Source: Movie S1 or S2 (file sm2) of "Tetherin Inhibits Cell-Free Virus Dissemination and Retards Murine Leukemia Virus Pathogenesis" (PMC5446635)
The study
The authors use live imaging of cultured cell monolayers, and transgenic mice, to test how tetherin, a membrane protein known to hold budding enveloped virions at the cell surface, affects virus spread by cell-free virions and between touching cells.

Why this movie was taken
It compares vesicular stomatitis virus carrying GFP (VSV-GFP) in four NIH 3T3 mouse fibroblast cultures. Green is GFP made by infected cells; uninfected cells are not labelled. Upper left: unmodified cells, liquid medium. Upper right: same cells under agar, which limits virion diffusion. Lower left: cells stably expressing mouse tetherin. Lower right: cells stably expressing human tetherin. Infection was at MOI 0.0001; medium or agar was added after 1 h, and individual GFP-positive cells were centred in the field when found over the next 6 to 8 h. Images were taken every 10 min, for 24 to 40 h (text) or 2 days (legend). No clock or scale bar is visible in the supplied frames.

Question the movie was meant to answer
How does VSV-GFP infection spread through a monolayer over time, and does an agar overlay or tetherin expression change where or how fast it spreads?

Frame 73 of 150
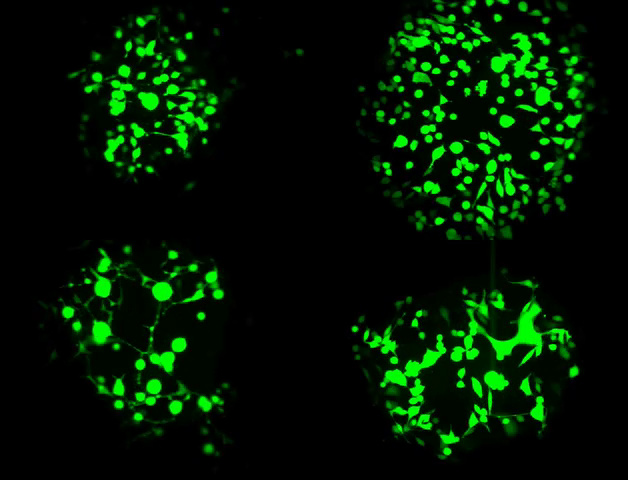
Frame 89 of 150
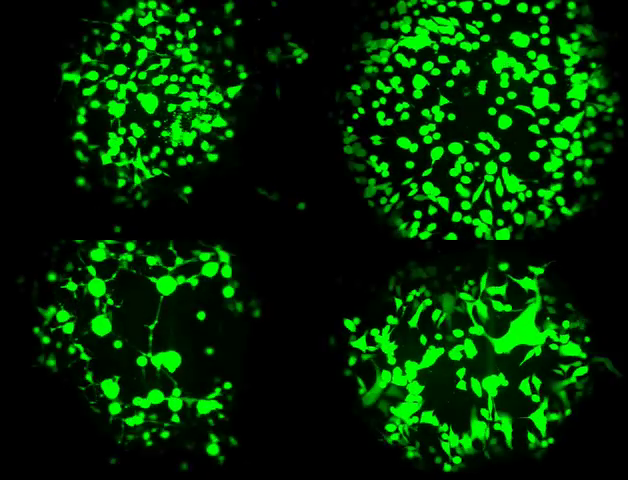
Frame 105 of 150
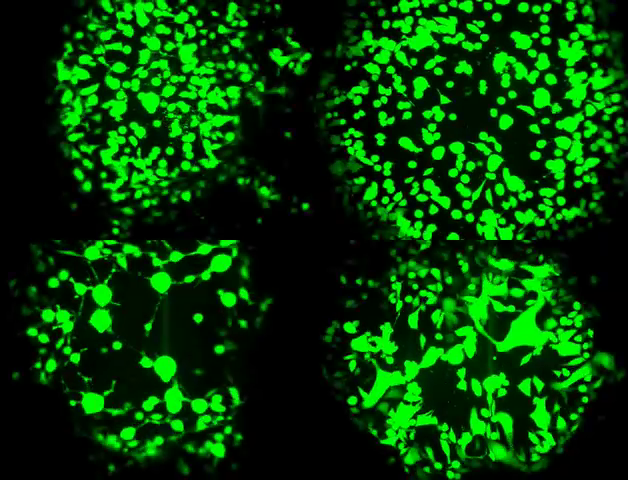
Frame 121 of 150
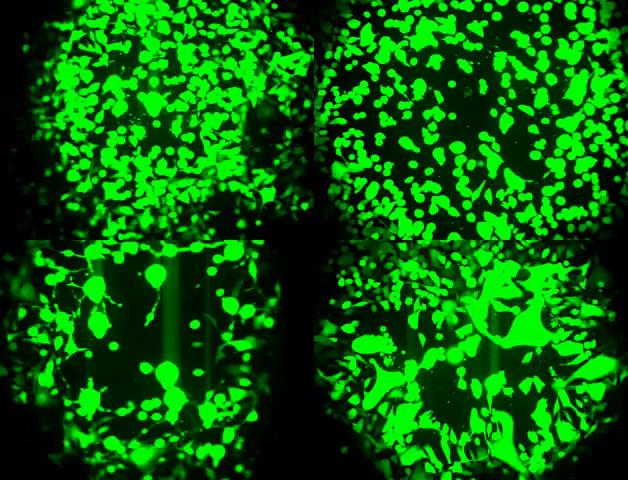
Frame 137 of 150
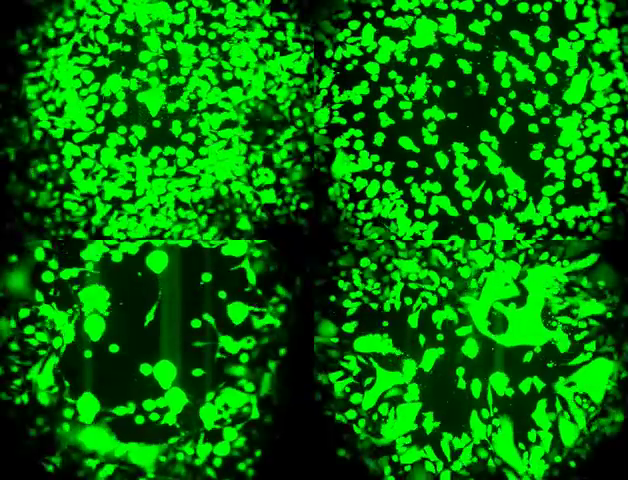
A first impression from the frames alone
Isolated cells inside the already surrounded interior switch on viral GFP hours late, without a visible contact. Seen: a dim cell appears in the interior at about frame 78-82 and brightens. Two more faint cells appear nearby at about 103-110 and brighten later. All are separated from visible positives by dark space, and the front passed this area much earlier. This shows that at least some cells remained in the dark interior rather than all being lost. Inference: they may be rare survivors infected late by short-range free virions or hidden contacts, cells in which an antiviral state delayed expression, or cells exposed after neighbours retracted. It is relevant because local non-contact release could occur despite tetherin.

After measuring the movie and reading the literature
Two or three late-infected cells in a plaque
Three cells on the dark right side of a tetherin-expressing culture do switch on viral GFP late, two of them about five hours after infected cells had nearly surrounded them, but uninfected cells are invisible here, so the movie cannot show whether virus reached them with or without contact.

No test in this movie can say whether virus reached these cells by contact: uninfected cells are unlabelled, and there is neither antibody nor interferon block. What can be tested is whether the cells are real, late and unusual.

They are real. Three of three brighten as compact objects, A from frame 73, B from 98 and C from 106; B and C stay within about 3 pixels. Their rise times of 7, 13 and 12 frames are normal for the panel.

Two of three are late. B and C lit 29 and 31 frames, about 5 h, after ten of twelve directions around them held infected cells, and stay late by 17 frames or more under nine settings. A does not fit the claim: no signal above threshold lay to its right before frame 100, so it was on the open side of the plaque.

None shows a bridge to an infected cell at onset. A is later drawn into the rim; C shows a link only from frame 134, and B never does. An infected cell's process had earlier swept close to A and C, but this is not evidence of contact: 75-93% of comparable dark sites had been approached as closely. The right rim filled at frames 95-104, about when B and C lit, but those cells were 27-42 pixels away, and the nearest neighbours had lit at frames 58-59 for B and 21 for C. Both results count against simple spread from the nearest cell.

Distance at onset is ordinary: onsets 19 or more pixels from a positive occur in all eight VSV panels, including agar. Being both late and isolated is rare: 3 clear cells of 617 onsets in four tetherin panels, B, C and one in sm1, against 0 of 848 without tetherin (p=0.07, pooled). The isolation rule penalises dense control panels and the cells are not independent, so I claim no tetherin effect.

The most likely account, about 60% and inferred, is ordinary short-range spread with variable delay in a layer where dark neighbours are invisible. Free virions over tens of micrometres (20%) and slow or protected cells (12%) remain open.

The paper describes contiguous foci with more syncytia and death under tetherin. Fig 1D shows bright cells inside a dark centre, untimed. Delayed, patchy VSV spread is known (PMC4984635). What remains is the timing of two cells here and one in sm1: a real but small observation. Labelling all membranes, with antibody added after encirclement, would decide it.

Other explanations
1. Short-range free virions despite tetherin, about 20%. For: no bridge at onset in 3 of 3; tetherin cultures still release virus (Fig 1A). Against: onset distance alone does not distinguish it, since onsets >=19 px from a positive are found in all eight panels (9 to 34 each), including 24 of 207 and 15 of 228 under agar. 
2. Slow or partly protected cells (antiviral state, low susceptibility), about 12%. For: B and C lag their nearest neighbours by 40 or more frames. Against: once on, they rise at a normal rate; that argues only weakly against delayed start. Untested. 
3. Cells or fragments that arrived, or settled into focus, about 5%. Against: B and C brighten in place with constant width. A moves only after lighting. 
4. Optical artefact, <3%. Camera streaks exist and gave one false hit at (167,334); A-C are compact and stay put.

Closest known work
PMC4984635 (opened, passages): reporter VSV spreading from single BHK-21 cells; delayed and patchy plaques, linked to defective particles, and a model in which single-cell stochastic expression propagates over rounds of spread. Same: uneven, delayed lighting of VSV-infected cells. Differs: no tetherin, and the passages read do not follow single late cells in a cleared centre. PMC5446635 (opened; the source): same assay, contiguous foci, death within foci, no late-onset analysis. PMC8310316 (abstract opening only): live single-cell plaque imaging. PMC11598947 (abstract only): donor-to-recipient timing for poliovirus. PMC5720808 (abstract only): VSV-G partly antagonises tetherin. Left as new: only the timing of two late interior cells here and one in sm1.

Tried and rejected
Field shift or splice; moving debris; camera streaks; unusually slow expression. Withdrawn from my first version: (a) earlier passage of infected processes as evidence of contact, because 75-93% of dark sites share it; (b) 'immediate neighbours lit together with B and C', because the closest neighbours lit much earlier; (c) '2 to 3 clear cases in sm1': closer viewing leaves one, since (457,314) is a cell process and (452,294) lags only 10 frames; (d) 'not special to this culture', narrowed to the distance at onset. Limits of the 3/617 against 0/848 count: the >=9 px isolation rule disfavours dense panels, streaks and moving processes had to be removed by eye, cells share panels so are not independent, and relaxing to 8 of 12 sectors adds unchecked hits (including one in the untreated panel of sm1 at 60 px). The first detector run gave no output.

